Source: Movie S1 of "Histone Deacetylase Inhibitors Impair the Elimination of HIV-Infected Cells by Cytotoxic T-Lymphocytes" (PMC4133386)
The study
HDACis are being tested as drugs to wake latent HIV. The authors ask how three of them (romidepsin, panobinostat, SAHA) affect human T-cell functions, including those of cytotoxic T-lymphocytes (CTL).

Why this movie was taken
It is the no-drug control for movies of drug-treated CTL. A human HIV-Gag-specific CTL clone was membrane-labelled with Alexa Fluor 555 cholera toxin B (red) and mixed with B lymphoblastoid cells (BLCL, the targets, no red label) that carry the matching HLA and were pulsed with the SLYNTVATL peptide. The cells sit in a 3D collagen matrix. Sytox green in the medium enters cells with disrupted membranes and binds DNA, so green marks dead cells of either type. Single field, brightfield merged with fluorescence. The printed clock (hh:mm) runs from 00:00 to 05:34 over 327 frames, about 1 min per frame. Scale bar 10 µm.

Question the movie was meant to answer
How do untreated CTL move and interact with target cells in collagen, and which cells, if any, become Sytox-positive, and when?

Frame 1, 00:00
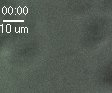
The system is a killer T cell clone facing the cells it was selected to recognise. Each CTL carries a receptor for the HIV Gag peptide SLYNTVATL held in the matching HLA on the BLCL surface. In other work, CTL crawl through collagen by actin-driven amoeboid movement, stop when the receptor engages, round up against the target and build a synapse. There they release perforin and granzymes: perforin opens the target membrane and granzymes start apoptosis, after which a CTL can detach and attack again. Cholera toxin B, bound to GM1 ganglioside in the CTL membrane, tells killer from target, and Sytox reports when a membrane fails, which can lag the lethal hit. Without drug, this run sets the baseline for movement, contact and killing, and also for deaths among the CTL themselves.

At 00:00 no cell can be resolved. The field, only about 50 µm across and so room for a few cells, holds diffuse shadows that are probably cells or matrix outside the focal plane. No CTL is clearly outlined by cholera toxin B, no contact can be identified, and no nucleus is distinctly Sytox-positive; the faint, diffuse haze is not evidence of death. The cells' starting state therefore remains unknown.

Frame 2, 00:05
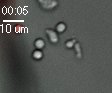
The system can now be read. Several living cells have come into view, most likely through refocusing or a shift of field, since none could be resolved before; their appearance is not migration. None has a Sytox-positive nucleus, so the visible cells still have intact membranes.

Two cells are elongated, one tapering to a narrow end, the polarised shape of a crawling lymphocyte in which actin pushes the front and myosin contracts the rear. Others are smooth and round, two of them side by side, and one bears a small protrusion toward an elongated neighbour. These may be first contacts, but closeness alone does not show a synapse.

Identity is unsettled: cholera toxin B is clear only in a small spot under the scale label. The small, polarised cells are probably CTL with weak visible label, and the larger, granular cell at the upper edge is a candidate BLCL. The field holds more cells than my first note suggested; by the scale bar the round ones measure only about 5 µm, small for lymphocytes, so I would not rely on absolute sizes.

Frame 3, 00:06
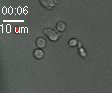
The motile cells are remodelling within a single minute while the round cells stay quiet, as expected when actin protrusion and myosin contraction are active in only some of them. The slender cell now has a compact body joined by a narrow waist to a small knob beside its round neighbour. The knob may be its trailing uropod, or the cell may be squeezing through a collagen gap. The neighbour's small protrusion is no longer visible, so it has retracted, left focus or become part of that knob. Both cells shifted about 1 µm further than the others, but a synapse is not shown.

The central cell has a broader, uneven outline, suggesting membrane ruffling, though sharper focus exaggerates this and also explains the round cells' duller, granular interiors. Its breadth and lack of visible cholera toxin B weaken my guess that it is a CTL. The label remains clear only in the spot under the scale text. No nucleus is Sytox-positive, so no membrane failure is detected.

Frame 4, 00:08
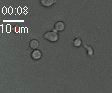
The slender cell is crawling away from its round neighbour, and its knob has drawn out into a thin tail joined to the body. This supports the uropod reading: myosin-driven contraction at the rear, with actin pushing the opposite end. It covers about 3-4 µm in two minutes by the scale bar, and the round neighbour follows about 2 µm. That cell may be towed by an adhesive tail or moving itself; either way, the contact looks brief rather than a stable synapse.

The central cell has pulled in its uneven margin and become a smooth teardrop, while a small process now bridges it and the upper round cell. Which cell made the process is unclear, and it could be probing or early adhesion.

I was wrong to call the round cells quiet: the upper member of the touching pair moved about 3 µm, much farther than its partner, so this is not uniform drift. Cholera toxin B still marks only the area under the scale label, and no nucleus is Sytox-positive.

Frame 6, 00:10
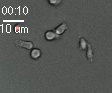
Crawling is spreading through the group: cells that were round are now polarising within one or two minutes, as when actin polymerisation concentrates at one side and myosin contracts the other. The upper cell of the touching pair first shows a small process beside it, then stretches to about 8 µm with a ragged, probably leading, edge pointing away from its partner. The cell above the central one also elongates, its ruffled end facing away from their contact. Fronts directed outward suggest crawling rather than synapse formation, where a CTL would spread against its target.

The central cell has rounded up, and its tapered end has switched to the side facing its neighbour; whether this is adhesion or a uropod is unclear.

The slender cell briefly bends, then straightens with a fine tip. Its former round neighbour becomes spindle-shaped and catches up, favouring self-propulsion over towing, so that contact was not simply ending. Cholera toxin B still identifies none of these cells, and none is Sytox-positive.

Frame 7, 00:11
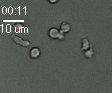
The upper member of the touching pair is breaking its contact by crawling: the ragged-fronted cell moves about 2 µm outward and opens a gap from its nearly stationary round partner, so that contact was brief and its front really was leading.

The central cell and its neighbour shift together by about 2 µm. The neighbour rounds up, leaving a small bead at its rear, probably a retracting uropod. The central cell advances roughly toward its knob, weakening my uropod option there; a protrusion or squeezing is likelier.

In the far pair, the slender cell shortens into a compact body, as in rear contraction, while staying beside its partner.

The crawlers have no Sytox signal. A faint tint of that channel beside the intense cholera toxin B spot under the scale text cannot be taken as a death: a very bright label can leave such a fringe, there is no nucleus-sized body, and the text hides the place. So no membrane failure is established yet.

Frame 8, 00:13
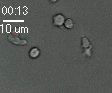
The central cell makes a fast reorientation: it travels about 6-7 µm in two minutes, roughly sideways to its old knob, which is gone. My claim that it was advancing toward its knob no longer holds; the knob was more likely a protrusion abandoned when actin growth shifted elsewhere, or a retracted uropod. Its granular neighbour moves only 2-3 µm and the two still touch, so the central cell has slid around it. Such a mobile contact suggests crawling adhesion, not a locked killing synapse.

In the far pair, the compact cell becomes irregular and extends a process along its partner's flank, consistent with renewed actin-driven probing of a lasting contact. The ragged-fronted cell continues away from its stationary partner.

The cholera toxin B spot is fainter and now lies against the ragged-fronted cell. No Sytox signal accompanies it; DNA-bound dye should persist, so nothing there has died. The spot may be a membrane fragment or an out-of-focus CTL; contact does not identify the crawler.

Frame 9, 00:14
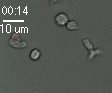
A labelled CTL is probably coming into contact with the ragged-fronted cell. The cholera toxin B signal now fills a rounded, cell-sized body emerging from under the scale text, so my membrane-fragment option looks less likely. The ragged-fronted cell has stopped gaining ground outward and curves around that body. This could be a CTL meeting an unlabelled cell, or one bent cell labelled only at its front; one minute of contact does not show a synapse.

In the far pair, the compact cell has become Y-shaped. One arm points away from its partner, replacing the process along the flank, and the stem still touches the partner. Such branching suggests competing actin-driven fronts, perhaps probing different collagen gaps. The partner lengthens into a smooth rod aimed at the junction, so both cells remain motile.

The upper pair moves 1-2 µm together, still touching, while the smaller cell points a new tip away from the contact, more like crawling than spreading on a target. No nucleus is distinctly Sytox-positive.

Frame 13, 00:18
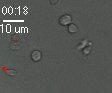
A clearly labelled CTL is crawling into the field, and it shows how the label sits on a moving cell. Its unlabelled front appears first at the edge, then a strongly cholera toxin B-positive rear follows, and the cell advances about 2-3 µm per minute. In other migrating T cells GM1 clusters in the tail (PMC3131241), which probably explains this pattern, so an unlabelled front does not rule out a CTL.

The other labelled body has become a round cell with its own dark outline, and the ragged-fronted cell is wrapped around it as a crescent. Separate outlines held for four minutes make two cells likelier than one cell labelled at its end. The crawler has stopped there, so this may be a CTL engaging a partner, although focus fades and a synapse cannot be seen.

The far pair has folded together: the Y-shaped cell's arms are gone, and the two now overlap as a changing tangle with a small bead. They are probably grappling or crawling over each other; I can no longer tell which cell is which.

The upper pair keeps its contact as the larger cell briefly extends and withdraws small processes. No nucleus is Sytox-positive, so no killing is detected.

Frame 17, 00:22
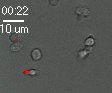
The smaller cell of the upper pair breaks off its long contact and crawls to a new one. After about 15 minutes together, its larger partner ruffles and moves about 9 µm away, while the smaller cell leaves in another direction, with a bead behind it that is probably its uropod. It covers about 10 µm and reaches the far pair, so three cells may now touch. Both upper cells are motile, and neither shows a lasting hold or death. The far pair had briefly compacted before separating into two bodies, so its tangle was reversible.

The labelled CTL advances about 10 µm, slowing late, with cholera toxin B still concentrated at its rear. It passes the nearly stationary round cell without turning, which suggests contact is needed for arrest, if that cell is a target.

The ragged-fronted cell has shortened from a crescent into an oval pressed against the rounded labelled body, so the contact between them now exceeds eight minutes. A crawler that stays put this long is behaving differently from those that touch and pass. No nucleus is distinctly Sytox-positive.

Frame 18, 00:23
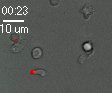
The small cell that left the upper pair rounds up within a minute of reaching the far pair. It moves about 2-3 µm further onto them, loses its rear bead and becomes a smooth sphere. Losing polarity on contact fits an arrest signal, which in other work follows receptor engagement on a CTL. However, this cell has no visible label, and its bright centre may partly be a focus effect as the pair beneath it fades, so a synapse remains a guess. Rounding can also precede death, but no nucleus is Sytox-positive.

The labelled CTL regains its earlier pace, about 3 µm in the minute, so its slowing was a pause. Cholera toxin B stays at its rear while the front hooks away from the round cell, probably actin-driven steering.

The larger upper cell becomes ragged, with several short processes, as if fronts compete. The other labelled body, still round and outlined, keeps touching its unlabelled neighbour across a narrow junction.

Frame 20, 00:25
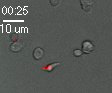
The labelled CTL crawls in two strokes and turns. In the first minute its rear advances about 4 µm while the hooked front gains little, so the cell bunches up, consistent with myosin contraction. In the second, a thin process extends about 5 µm in a new direction, toward the far group. The hook was therefore a short-lived front, and steering here probably means abandoning one actin protrusion for another. Cholera toxin B stays rearward, now also over the cell body. The tip is still about 8 µm short of the group, so attraction to it is only a guess.

In that group, the smooth sphere becomes granular and irregular, and by 00:25 a small oval cell sits beside it. Overlap hides which cell is which, but my arrest reading now looks weaker: the sphere lasted only about a minute and may have been largely focus.

The ragged upper cell crawls out across the field edge. The other labelled body stays against its oval neighbour, now clearer, with a dark line between the two. No nucleus is Sytox-positive.

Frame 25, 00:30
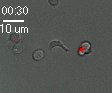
The labelled CTL makes its first clear contact with the far group and begins to compact there, a possible start of arrest. It travels about 18 µm in five minutes. First it withdraws its thin process, then its front forks, and then it meets an unlabelled cell coming the other way. The two tangle for a minute or two and pass, so that contact did not hold the CTL. By 00:29 its front reaches the round cell, with cholera toxin B behind. By 00:30 it has shortened into a compact body against that cell, its label near the contact. This fits loss of crawling polarity after receptor engagement, but one minute and overlap cannot show a synapse.

The passing cell is the small oval, which stretched off the round cell on a thin tail and let go. It is now heading toward the central round cell. Its motility suggests a weakly labelled CTL, though a target cell may crawl too.

The other labelled body and its oval neighbour keep separate outlines. No nucleus is Sytox-positive, so no killing is detected.

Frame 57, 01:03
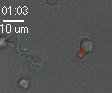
Several motile cells stop on partners, and the first membrane fails. The labelled CTL arrests on the round cell: its label shifts less than 2 µm in 33 minutes, after crawling up to 5 µm per minute, which fits a receptor-driven stop and perhaps a synapse. A second, unlabelled crawler comes in at about 4 µm per minute, reaches this couple at 00:41 and joins them; from 00:44 a small dark body lies on the target's far side from the CTL, probably that cell. The target may thus be held by two attackers. Its broader, paler look after 00:56 comes with an abrupt focus change, so swelling is unproven; it is Sytox-negative.

The cell that had passed the CTL reaches the central round cell at 00:33, draws in its tail within about four minutes and stays, as two overlapping outlines that separate slightly by 00:54. The central cell turns lobed and granular, partly through focus, so it too may be under attack by an unlabelled CTL.

The other labelled cell stretches into a triangle with fine processes. From about 01:00 its oval neighbour, the former ragged-fronted crawler, gains a faint, cell-sized Sytox signal, some 45 minutes after their contact began.

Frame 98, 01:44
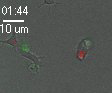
The oval cell beside the triangular CTL has now died: its faint Sytox signal of 01:03 builds over about 40 minutes into a bright, cell-sized one, as dye keeps reaching its DNA. The gradual rise suggests a slow leak, perhaps late apoptosis, rather than sudden rupture. The CTL stays alongside, cholera toxin B facing the dead cell, so a CTL kill is likely, though the lethal hit was not seen.

The arrested CTL keeps its contact past 70 minutes. A smooth, dark-edged body now fills the space between its label and the pale target. It emerges where the second crawler had settled behind the target, so it is more likely that cell than the CTL's own front, though their outlines merge. The pale target looks smaller, partly because it is covered, and gains a trace of Sytox from about 01:30, suggesting early membrane failure.

The central cell shrinks to a granular remnant between about 01:12 and 01:20 and turns faintly Sytox-positive from about 01:30. As it shrinks, the cell lying on it since 00:33 is revealed as a living spindle with fine processes, reaching toward the dead oval. That unlabelled cell is the best candidate for its killer. The lower round cell, Sytox-negative, becomes lobed and crawls out.

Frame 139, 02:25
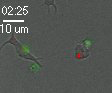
A second likely CTL kill is now reaching membrane failure: the pale cell held by the arrested CTL goes from a trace of Sytox to a clear signal, rising gradually as the oval's did. The labelled CTL stays Sytox-negative and attached, about two hours after first contact. The living mass against the victim is probably two cells: it covers about 50 µm², roughly twice the crawling CTL, and around 02:00-02:20 it shows separate rounded units. Between 02:18 and 02:25 the mass broadens while cholera toxin B condenses to one spot away from the victim, so cortex and membrane are still being remodelled. Detachment has not been seen.

The central remnant also becomes clearly Sytox-positive and more compact, mostly after 02:06, with the unlabelled spindle cell still against it about an hour and fifty minutes after it arrived. That long contact makes the spindle cell a plausible killer, but no hit was seen.

A weak signal in the cholera toxin B channel appears over the dead oval from about 02:00, just as its Sytox becomes intense. No labelled process is seen moving onto it, so spill-over from bright Sytox is the simplest reading, and it says little about whether the oval was a CTL. The triangular and upper-edge cells keep fine processes without travelling, unlike the fast crawlers, perhaps through adhesion to collagen.

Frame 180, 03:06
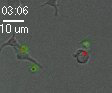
The living mass on the pale cell stays restless but does not leave: it still touches, or nearly touches, its dead victim about 2.5 hours after the CTL's first contact. The cholera toxin B spot jumps about 3 µm from the far side to the victim's side within one or two minutes of 02:25, drifts away again by about 02:50, and gathers near the victim at 03:06. The spot facing away was therefore a passing state. So fast a jump fits a CTL turning in place or crawling over a companion: the mass shows rounded, separately edged units until about 02:45, then closes into one outline about 8 µm across, too large for the CTL that crawled in. It ends clear inside, with a small knob; stress is possible, but it remains Sytox-negative.

No further cell becomes clearly Sytox-positive. The central remnant condenses and its signal brightens, consistent with nuclear shrinkage and continued dye binding. The spindle cell withdraws its side branch but stays against it.

The triangular cell also remains Sytox-negative. The remnant, which no labelled cell visibly touched, now gains the same weak cholera toxin B-channel signal as the dead oval once its Sytox becomes as bright. That supports spill-over, so the signal on the oval is not evidence of transferred CTL membrane or of a dead CTL.

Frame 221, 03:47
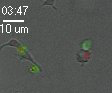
The living mass on the pale cell keeps reshaping without leaving, about 3.3 hours after the CTL's first contact. Its round, clear outline becomes lobed, and the cholera toxin B spot shifts and spreads. By 03:47 the label is dimmer and the outline ragged, with a small bud. This could be strong cortical contraction, the CTL and its probable companion shifting over one another, or blebbing before death, though defocus also dulls it; there is no clear Sytox signal. The dead cell swings about 2 µm one way by 03:20 and back across the mass's top, while the central remnant hardly moves, so victim and live partners are probably still adhering and tugging. From 03:33 Sytox fills a larger part of that victim, consistent with further permeabilisation or spreading DNA, not a new death.

The spindle cell draws its body toward the central remnant, while the triangular cell loses its upper process by 03:47 and becomes arched. Both remain Sytox-negative, so they are remodelling live cells held nearly in place. No additional cell clearly loses membrane integrity.

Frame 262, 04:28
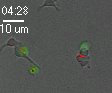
The living mass on the pale cell keeps remodelling without leaving, four hours after contact. Cholera toxin B gathers into a bright central patch by 03:54, so the earlier dimming was a passing spread or defocus, not label loss. From 04:14 a dark-rimmed, unlabelled body separates the label from the dead victim, and by 04:28 the mass is lobed and lengthened, with the label as a band near that body and a small bead beyond the far end. The body could be a lobe of the CTL or its unlabelled companion. Actomyosin contraction in live cells could produce these shapes; so could apoptotic blebbing, which often precedes membrane failure. Without clear Sytox, both remain open.

The spindle cell first stretches past the central remnant, then draws its bulk back onto the dead oval, leaving a thin tether. This reverses its earlier shift, so it is shuttling between two corpses, probably through adhesion. The oval itself is dragged nearly 2 µm toward the triangular cell by 04:07 and partly returns, while the remnant scarcely moves, so live neighbours are pulling on it. The triangular cell pulls back slightly, keeping only a fine link to the oval. No new cell clearly becomes Sytox-positive.

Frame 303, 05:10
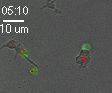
The living mass on the pale cell keeps changing its lobes, still against its victim about 4.7 hours after the CTL's first contact. The dark body bridging label and victim thins by 04:50, is broad again by 04:56 and persists, the far bead is gone, and cholera toxin B has gathered from a band into a compact central spot. Reversible lobes favour a live, contractile cortex, or two live cells sliding past each other, but prolonged apoptotic blebbing would look similar. The lack of clear Sytox entry shows only that the membranes are still holding.

The spindle cell, broad around the dead oval until about 04:50, slims and by 05:10 sends fine branches beyond it toward the triangular cell, while its tether to the central remnant stays. The oval's signal tightens and the oval moves about 1 µm away from the triangular cell as this happens, so it is still being pulled. The triangular cell stretches a process over the oval by 05:03 and withdraws it within minutes, probably actin-driven probing from an anchored body. No new cell becomes clearly Sytox-positive, so detected deaths remain at three.

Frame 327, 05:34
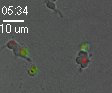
The spindle cell lets go of the central remnant. After 05:22 its tether shortens and thickens, ending about 4 µm back by 05:34 with a clear gap, while its fine branches disappear and it draws in between the dead oval and the triangular cell. This fits failed adhesion followed by actomyosin contraction. It shows a live, contractile cell finally leaving a corpse it had touched since 00:33, long after that cell's membrane failed.

The labelled CTL never detaches from the pale cell within the movie, about five hours after contact. The ragged outline swells into several smooth, dark-rimmed lobes, with a thin tail from about 05:26, while cholera toxin B stays a compact central spot almost to the end. Such lobes make apoptotic blebbing a stronger possibility, but some may belong to the unlabelled companion, and without clear Sytox death is not shown.

The triangular cell rounds up as its label becomes clearer, and the upper-edge cell trades branches for one long process. Untreated CTL thus crawled, arrested and probably killed two of the three cells that became Sytox-positive. The third, the remnant, had an unlabelled motile cell on it throughout, perhaps a weakly labelled CTL. No clearly labelled CTL definitely died.

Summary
Untreated CTL search collagen by crawling, settle on some cells, and probably kill by a slow, contact-dependent route. From 00:05 to 00:30 most visible cells polarise, switch fronts and make brief contacts. One labelled CTL crawls at about 2-5 µm per minute with cholera toxin B at its rear, as GM1 does in other migrating T cells (PMC3131241), although the small apparent cell sizes make absolute speeds doubtful. It reaches a round cell around 00:29, stops, and is still there at 05:34; an unlabelled crawler joins it at 00:41. Another unlabelled crawler settles on the central cell at 00:33. Three cells lose membrane integrity: the oval beside another labelled cell (faint Sytox from about 01:00, bright by 01:44), the pale cell held by the CTL (trace from about 01:30, clear by 02:25), and the central cell (faint from about 01:30, clear by 02:25). No new death is clear afterward. Receptor engagement, perforin and granzymes are known from other work and cannot be seen here.

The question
The movie answers this partly. It clearly shows fast crawling and brief contacts (00:11, 00:23), then lasting arrest (from 00:30, still present at 01:03 and 05:34). Three cells become Sytox-positive between about 01:00 and 02:25, each after some 45 to 70 minutes of contact with another cell. The pale cell is the best-supported CTL kill, because a labelled CTL was attached for an hour before its membrane failed, though an unlabelled cell probably helped. The oval is a likely kill by its labelled neighbour, but the oval had itself crawled there, so it could be a target or a weakly labelled CTL. The central cell's only visible partner was the unlabelled cell that arrived at 00:33 and later became the spindle. No clearly labelled CTL becomes Sytox-positive by 05:34. Weak, uneven labelling leaves many identities uncertain, and one field cannot give killing or death rates.

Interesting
1. The CTL stays on its victim for about three hours after clear Sytox entry, in a restless, lobed mass. That mass covers about 50 µm², roughly twice the crawling CTL, so it probably includes the crawler that joined at 00:41. The lobes may be two live cells shifting, or one slowly dying. The persistence is clear; the cause is not. A uniform cytoplasmic CTL dye with caspase and calcium reporters would separate these, and caspase inhibition in the target would test whether target death normally triggers release.

2. The dead oval gains a weak cholera toxin B-channel signal after about 02:00, which looks like CTL membrane. The central remnant, never visibly touched by a labelled cell, gains the same signal once its Sytox is as bright, and unlabelled dead cells in the companion SAHA movie also gain it. Spill-over from bright Sytox is the likeliest cause; free toxin binding to dead cells is possible. Single-dye controls would decide. I am fairly confident it does not show membrane transfer.

3. All three Sytox signals appear long after contact and rise over tens of minutes, suggesting apoptosis with late leakage rather than immediate rupture. I am moderately sure of the timing, less of the mechanism. Other work describes the CTL hit on B lymphoma cells as a yes/no event (PMC8410835); whether two attackers mattered here is unknown. A granzyme B or caspase-3 reporter in BLCL, with perforin-deficient CTL as a control, would time the lethal hit.

